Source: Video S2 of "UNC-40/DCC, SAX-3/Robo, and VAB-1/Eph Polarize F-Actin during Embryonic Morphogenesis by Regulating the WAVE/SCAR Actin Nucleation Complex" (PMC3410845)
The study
The authors ask how guidance signals known from axon migration act on the actin cytoskeleton in the epidermis of living C. elegans embryos during morphogenesis, when epidermal cells migrate ventrally to enclose the embryo. They compare wild type with mutants.

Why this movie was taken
It gives close-ups of the two anterior Leading Cells of the ventral epidermal row in one embryo per genotype. The epidermis-specific transgene plin-26::VAB-10 actin-binding domain::GFP reports F-actin; pseudo-colour runs from blue (low) to yellow (high). Six labelled panels: top, wild type, gex-3(zu196) (WAVE/SCAR actin-nucleation complex component), unc-40(n324) (netrin receptor, DCC); bottom, unc-6(ev400) (netrin), sax-3(ky123) (Robo receptor), vab-1(dx31) (Eph receptor). Spinning-disc confocal projections, 23°C, one image every 2 min, starting at the onset of epidermal migration, for about 40 min according to the paper; the unc-6 sequence may end earlier. Ventral is probably down and anterior left. No clock or scale bar is known.

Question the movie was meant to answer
How do F-actin level, its ventral-to-dorsal distribution and leading-edge behaviour in the Leading Cells compare between genotypes over time?

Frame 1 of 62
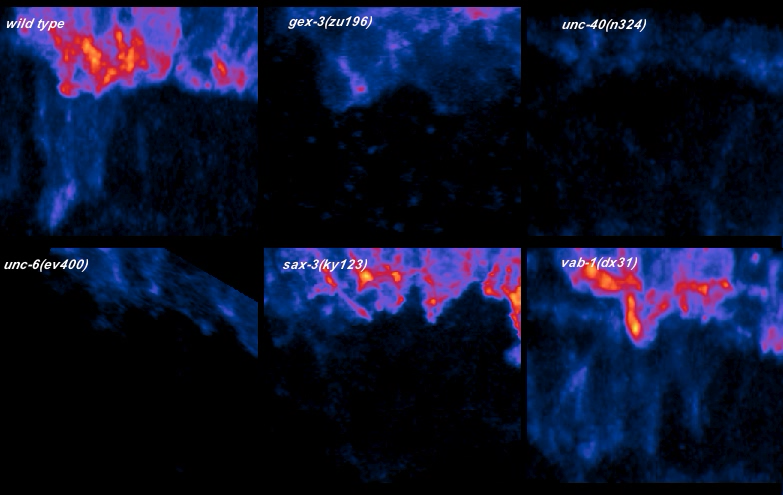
The two anterior Leading Cells on each side of a *C. elegans* embryo pull the epidermal sheet ventrally over the neuroblasts until they meet their contralateral partners at the midline; the more posterior pocket cells then close the rest (PMC13072950). From other work, WAVE/SCAR, which includes GEX-3, activates Arp2/3 to build the branched actin that drives their protrusions. The experiment asks whether netrin (UNC-6) and its receptor UNC-40, SAX-3/Robo and the Eph receptor VAB-1 set how much F-actin forms and where. All these signals also act in the underlying neuroblasts (PMC7151205), so their effects on the epidermis could be partly indirect.

At migration onset, wild-type Leading Cells already concentrate F-actin in a mesh near their ventral front, with less more dorsally, as expected of cells polarised to advance. The gex-3 cells hold little F-actin beyond one streak near the edge, consistent with impaired nucleation. The unc-40 and unc-6 cells are also dim, without a strong ventral enrichment. By contrast, sax-3 cells have abundant F-actin along a jagged edge, and vab-1 cells pack theirs into patches and one narrow ventral projection, so actin is plentiful but unevenly organised.

With one embryo per genotype, reporter expression, focal depth or viewing angle could contribute: the gex-3, unc-6 and sax-3 embryos lie more on their sides than the wild type. A second vab-1 embryo (Video S1) has less than half this F-actin signal, and a single frame cannot show protrusion dynamics.

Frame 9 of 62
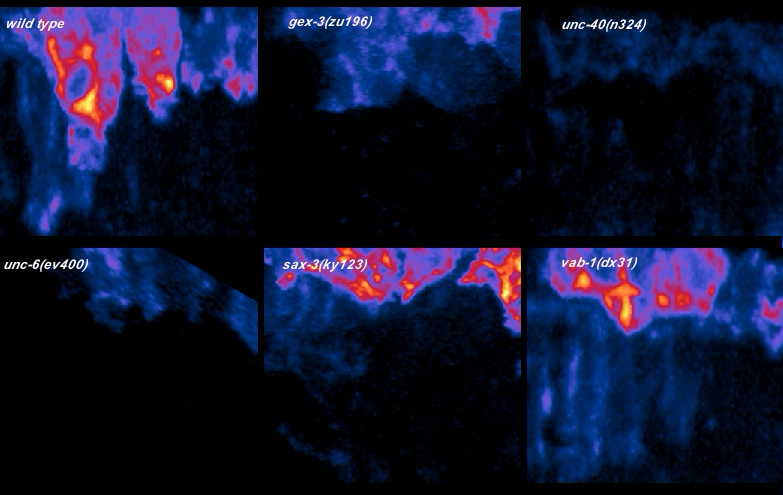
The wild-type Leading Cells are now migrating. The anterior one tapers and pushes well ventral of its starting edge, while its neighbour begins a shorter advance. F-actin stays dense through the front part of the anterior cell, with a fainter protrusion ahead of it. This fits new branched actin extending the edge while a denser network behind supports it, though turnover cannot be read directly here. The F-actin-poor oval behind the front may be the nucleus, which would exclude cortical actin.

None of the mutants matches this advance. The gex-3 edge stays almost in place and its streak becomes more diffuse, as expected if nucleation limits protrusion. The unc-40 cells remain dim and barely move. The unc-6 cells do send out a protrusion, but it then largely withdraws, so protrusion without netrin is possible but not sustained in this embryo. Another unc-6 embryo (Video S3) extends and holds a broad wedge, so instability cannot be taken as the rule. The sax-3 cells remain F-actin-rich as their projections merge into blunter fronts, and the vab-1 projection shortens slightly, so abundant F-actin alone does not ensure migration.

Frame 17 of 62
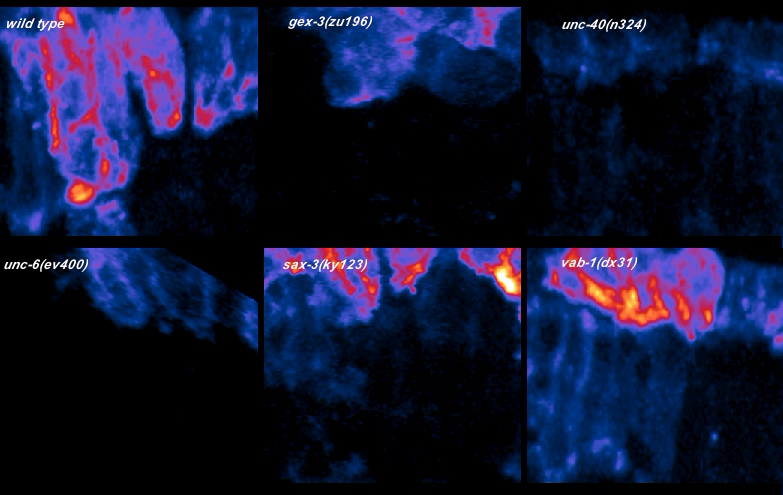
The wild-type Leading Cells keep converting protrusion into advance, and the anterior one is now reaching its contralateral partner. Its faint protrusion has filled with F-actin and become the broad body of the front, while the posterior neighbour follows more slowly. The dense actin that sat behind the front gives way to lengthwise strands and a mesh, and a compact focus forms at the tip, suggesting that the network is rebuilt as the cells move. The F-actin patch just ventral of the tip belongs to the opposing Leading Cell: in the wider view of this embryo (Video S1) it extends from the other side, and the two fronts come close together between frames 13 and 17. The reporter cannot show whether they have adhered. The F-actin-poor oval noted earlier does not persist in place, which weakens its reading as a nucleus.

In vab-1, separate patches join into a band along the ventral edge, with only slight local advance, so enriching actin at the front is not sufficient. In sax-3, a gap opens between neighbours as one narrow projection extends, while the cell behind them holds the densest F-actin yet draws its front back, so its actin and its movement are also uncoupled. The unc-6 cells extend again and partly withdraw, supporting unstable protrusion. The gex-3 cells gain a weak edge streak without advancing, and unc-40 cells stay dim and nearly still.

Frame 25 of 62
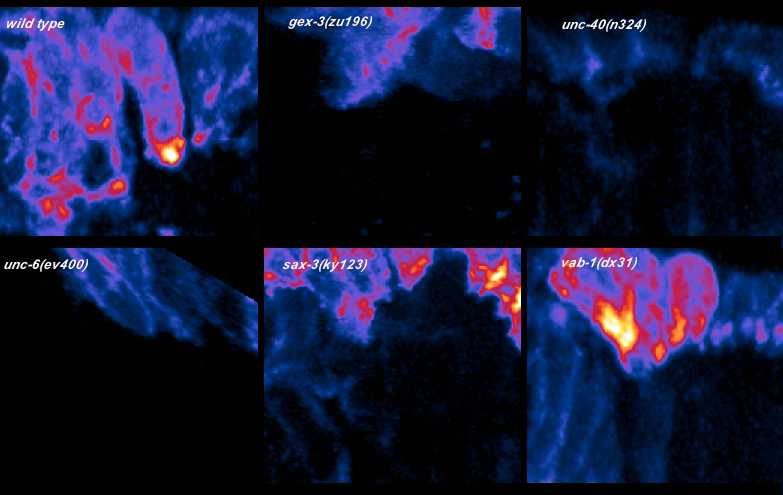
The two wild-type Leading Cells are now at different stages. The anterior one has met its contralateral partner and remodels actin at the midline: the compact focus at its tip opens into an arc, then flattens into a transverse band that begins to break into patches, while advance stops. In the wider view of this embryo (Video S1) the band lies where the two fronts abut, as expected if protrusive actin is being converted into a junctional belt, though adhesion itself is not reported. Its posterior neighbour keeps moving ventrally across open substrate as F-actin builds at its front, first as a crescent on one side, then as a focus at the tip. This suggests local assembly or compaction that shifts within the front.

The vab-1 cells now advance clearly, drawing into a ventral wedge with dense F-actin behind a fainter tip, so VAB-1 loss does not abolish protrusion. In sax-3, one projection lengthens while its shorter posterior neighbour lags, supporting poor coordination. The unc-6 cells gain lengthwise strands but little ground. The unc-40 cells form a brief F-actin spot and a small protrusion. The gex-3 cells gain F-actin along a lateral border, yet their front remains stalled.

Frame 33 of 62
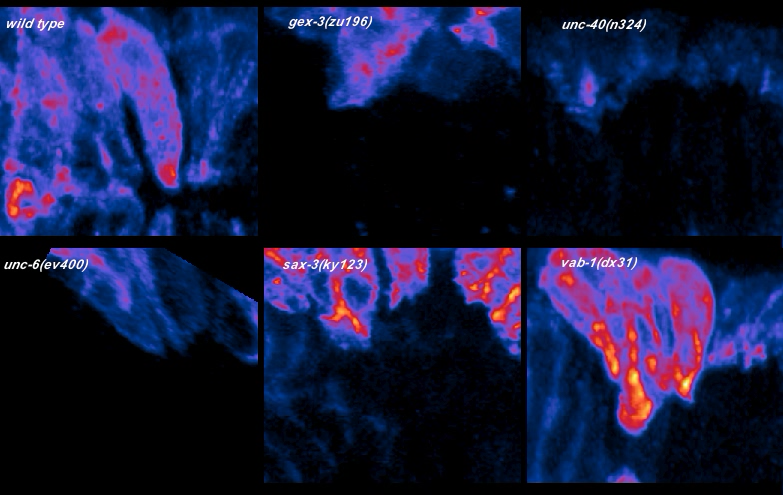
The vab-1 Leading Cells now make their largest advance, and they do it unevenly. Faint protrusions extend ahead of the dense F-actin and then fill with it, the same sequence as in wild type. The former patch is drawn into lengthwise strands feeding a long anterior prong, while the posterior cell extends a shorter one. Losing VAB-1 therefore spares protrusion, but the front moves as separate points, perhaps because neighbours or the substrate no longer coordinate it.

In wild type, F-actin declines as migration nears its end. The posterior cell still gains some ground while its tip focus shrinks, and a bright spot behind the anterior front flares and disperses within a few minutes, suggesting brief local assembly or contraction. The anterior cell's midline band gathers into patches and then an arc-shaped focus against the contralateral cell, so actin at the contact keeps being remodelled.

In sax-3, the longer projection gains a dense F-actin core with only slight advance, again uncoupling amount from movement. The unc-40 cells begin a real advance: an F-actin streak builds behind the front, and a broad, faint protrusion spreads ahead of it before one side recedes. The unc-6 edge creeps forward, and gex-3 stays stalled.

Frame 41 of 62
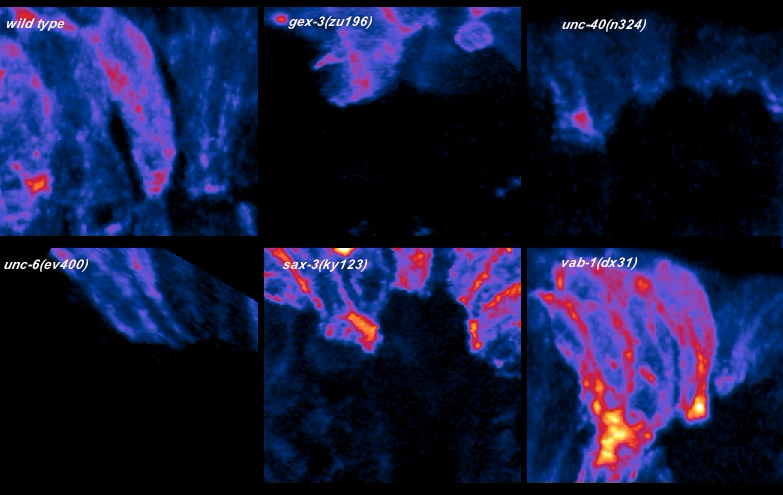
The anterior vab-1 prong now appears to join F-actin-rich tissue approaching from the ventral side, probably its contralateral partner. A narrow neck first links the two, then a broader bridge fills with dense F-actin, perhaps as a new junction recruits actin or the cells compact there. Fusion or sealing cannot be read from this reporter. The posterior prong trails, its tip focus moving slightly ventrally, so losing VAB-1 still permits local meeting but leaves the front uneven. A bright spot between the prongs flares and vanishes, suggesting transient assembly or contraction.

In wild type, the posterior Leading Cell completes its migration: a fainter tip rises from the ventral side to meet it by about frames 37 to 39, some 20 min after the anterior pair met, and its own tip then loses F-actin. The anterior cell's midline focus flares for a single time point, then shrinks, so contact does not end actin bursts there.

The unc-40 cells make a further modest advance and build a focus near the tip, so some polarised protrusion remains without the receptor. In sax-3, F-actin compacts in the longer projection as its front creeps forward, and a faint protrusion emerges from the cell across the gap behind it. The unc-6 edge gains little ground. The gex-3 front remains stalled, but an F-actin-rich spike or border appears on its anterior side, so actin can still assemble or gather away from the front.

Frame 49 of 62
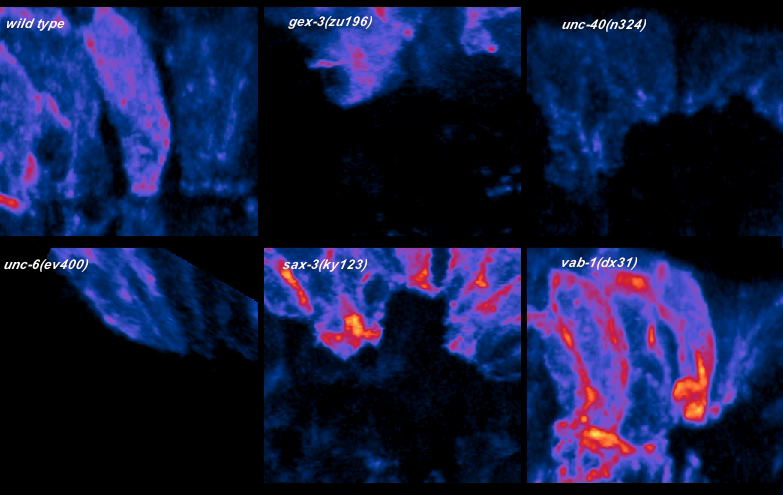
The vab-1 Leading Cells now reorganise actin where the anterior prong seems to meet opposing tissue. The lengthwise F-actin becomes a broad transverse band, which then narrows and dims. This would fit actin assembling along a new contact and then being released, though sealing is still unproven. The posterior prong hardly advances. Its tip focus spreads back along one side, then gathers into a hooked tip, so actin rearranges without driving movement.

In wild type, the posterior front has stopped against its partner and its actin evens out. Faint puncta in the next cell back, probably the first pocket cell, line up level with that tip along the midline, suggesting that the meeting line is extending posteriorly.

The sax-3 longer projection shifts dense F-actin between two sides of its front with no net gain, so strong actin activity is poorly converted into advance. In the unc-40 cells, the tip focus disperses as a faint protrusion extends, so advance here accompanies falling F-actin. The gex-3 front stays stalled, keeping its anterior spike. The unc-6 cells are unchanged from frame 45 because their sequence has ended, so stillness there cannot be read as arrest.

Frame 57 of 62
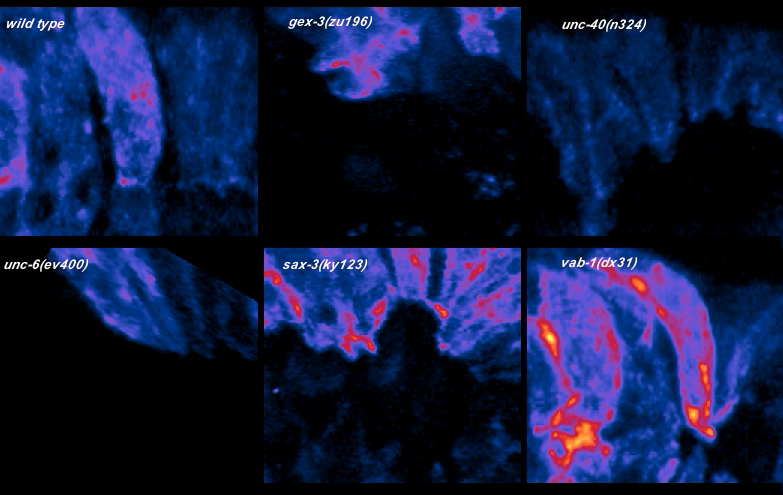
The posterior *vab-1* Leading Cell goes through a burst of actin assembly or compaction, then makes a small advance. Within about 6 min its hooked tip focus swells past the top of the display scale over a larger area than any earlier flare, opens into a ring and is lost, leaving a narrow point slightly farther ventral and a streak along one side. Actin is therefore removed as readily as it accumulates, but the cycle yields little ground. In the anterior cell, the transverse band recondenses at the presumed contact, so its earlier dimming was not a final release. This sequence stops changing at frame 55, so later stillness is not arrest.

The *unc-40* cells do the opposite: one extends a faint, narrow protrusion well ventrally, and its neighbour pushes out a shorter point. In the wider view of this embryo (Video S1), the long one comes close to the contralateral tissue by now, about 40 min after the wild-type anterior cells met. Without the receptor, migration is delayed and actin-poor but not abolished.

In wild type, a thin F-actin bar forms across the posterior tip, level with its neighbour's line of puncta, then draws to one side, supporting a midline junction. In *sax-3*, the dense front thins and splits without clear advance. The *gex-3* cells redistribute F-actin but stay stalled, and *unc-6* remains uninformative.

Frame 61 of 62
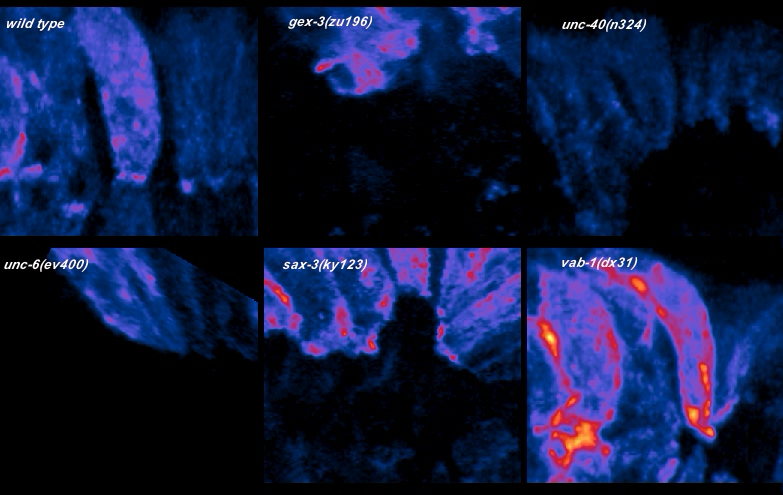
The wild-type cells now organise F-actin along the ventral midline, as expected when migrating fronts convert into junctions. The posterior Leading Cell's one-sided tip focus becomes a bar spanning its blunt end, and this persists as puncta. The anterior cell shows a transverse bar at nearly the same level, and a spot brightens in the next cell's line of puncta. The fainter tissue continuing ventrally beyond this line is the contralateral epidermis, so the fronts are in apposition along it, though sealing still needs a junction marker.

The *unc-40* cells fill in the notch beside their long protrusion, giving a broader front that remains F-actin-poor as its tip lies close to contralateral tissue. The *sax-3* longer projection breaks its dense transverse band into separate foci without clear advance, so actin is again remodelled without productive movement. The *gex-3* front stays stalled and has even drawn back slightly. The *vab-1* cells are identical throughout because that sequence has ended, as with *unc-6*, so neither shows biological arrest.

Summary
Leading Cells enclose the embryo by building F-actin at their ventral edge, advancing, then rebuilding it at the midline. The file holds 31 images, each shown twice. At 2 min per image they span about 60 min rather than 40, and times below use that spacing, which matches the clock in the companion Video S3.

Wild-type cells begin with a dense front mesh (frame 1, 0 min). The anterior cell leads: a faint protrusion fills with F-actin and reaches its contralateral partner by about frame 17 (16 min), and the posterior cell meets its own by about frame 39 (38 min). F-actin then falls, and bars and puncta line the midline by frame 61 (60 min), although sealing is unproven.

The *gex-3* cells gain F-actin but never advance. The *unc-40* cells stay dim and nearly still until about frame 25 (24 min), then advance behind faint protrusions, one nearing contralateral tissue by frame 57 (56 min). The *unc-6* cells protrude, withdraw and creep forward until their sequence ends at frame 45 (44 min). The *sax-3* cells keep remodelling abundant F-actin with little advance. The *vab-1* cells gather theirs into separate prongs, one apparently meeting opposing tissue by frame 37 (36 min). Their sequence ends at frame 55 (54 min).

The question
Partly. Wild type has high, ventrally enriched F-actin that roughly halves as migration ends (frames 1, 17, 33, 61). The *unc-40* and *unc-6* cells hold the least; *unc-40* enrichment is weak at first, then becomes a local focus near the tip (frames 33, 41). The *gex-3* cells start low but nearly double, ending close to wild type and without lasting ventral enrichment (frames 1, 33, 61). The *sax-3* and *vab-1* cells hold plenty: in *sax-3* it forms shifting foci at a poorly advancing edge (frames 33, 49), and in *vab-1* it builds a ventral band, then prongs (frames 17, 33). Edge behaviour separates as stalled (*gex-3*), unstable (*unc-6*), delayed (*unc-40*), poorly productive (*sax-3*) and uneven (*vab-1*).

Embryos vary, so firm ranking or proof of cause is not possible. A second *vab-1* embryo (Video S1) has less than half this F-actin signal and still has an open gap at the end, and another *unc-6* embryo (Video S3) holds a broad wedge. Expression, depth and viewing angle also differ, no cell-boundary marker is present, and these signals also act through neuroblasts (PMC7151205).

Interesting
1. The *gex-3* cells accumulate F-actin while stalled (frames 1, 33, 61). Formin-made or maternally supported actin, or contractile compaction, could explain this. The rise is clear here, its cause unknown. Deplete formins or myosin in *gex-3* embryos and measure F-actin with an independent reporter.

2. The *unc-40* cells extend late protrusions with little F-actin (frames 31, 49, 61) and come close to contralateral tissue about 40 min after wild type meets it. Sparse actin may suffice, another receptor may act, or neighbours may pull them. I am moderately sure that these are true protrusions. Image a membrane marker, test *unc-40* double mutants with *sax-3* or *vab-1*, and laser-cut neighbouring attachments.

3. The posterior *vab-1* tip focus swells, opens into a ring and disappears with little advance within about 6 min (frames 49 to 55). Shorter-lived flares occur elsewhere, including in wild type (frames 27 and 35), so bursts are not specific to the mutant. These could be contractile pulses or assembly bursts poorly linked to adhesion. The sequence is clear in one cell, the mechanism speculative. Image myosin, Arp2/3 and cadherin together at faster intervals, and restore VAB-1 only in neuroblasts.

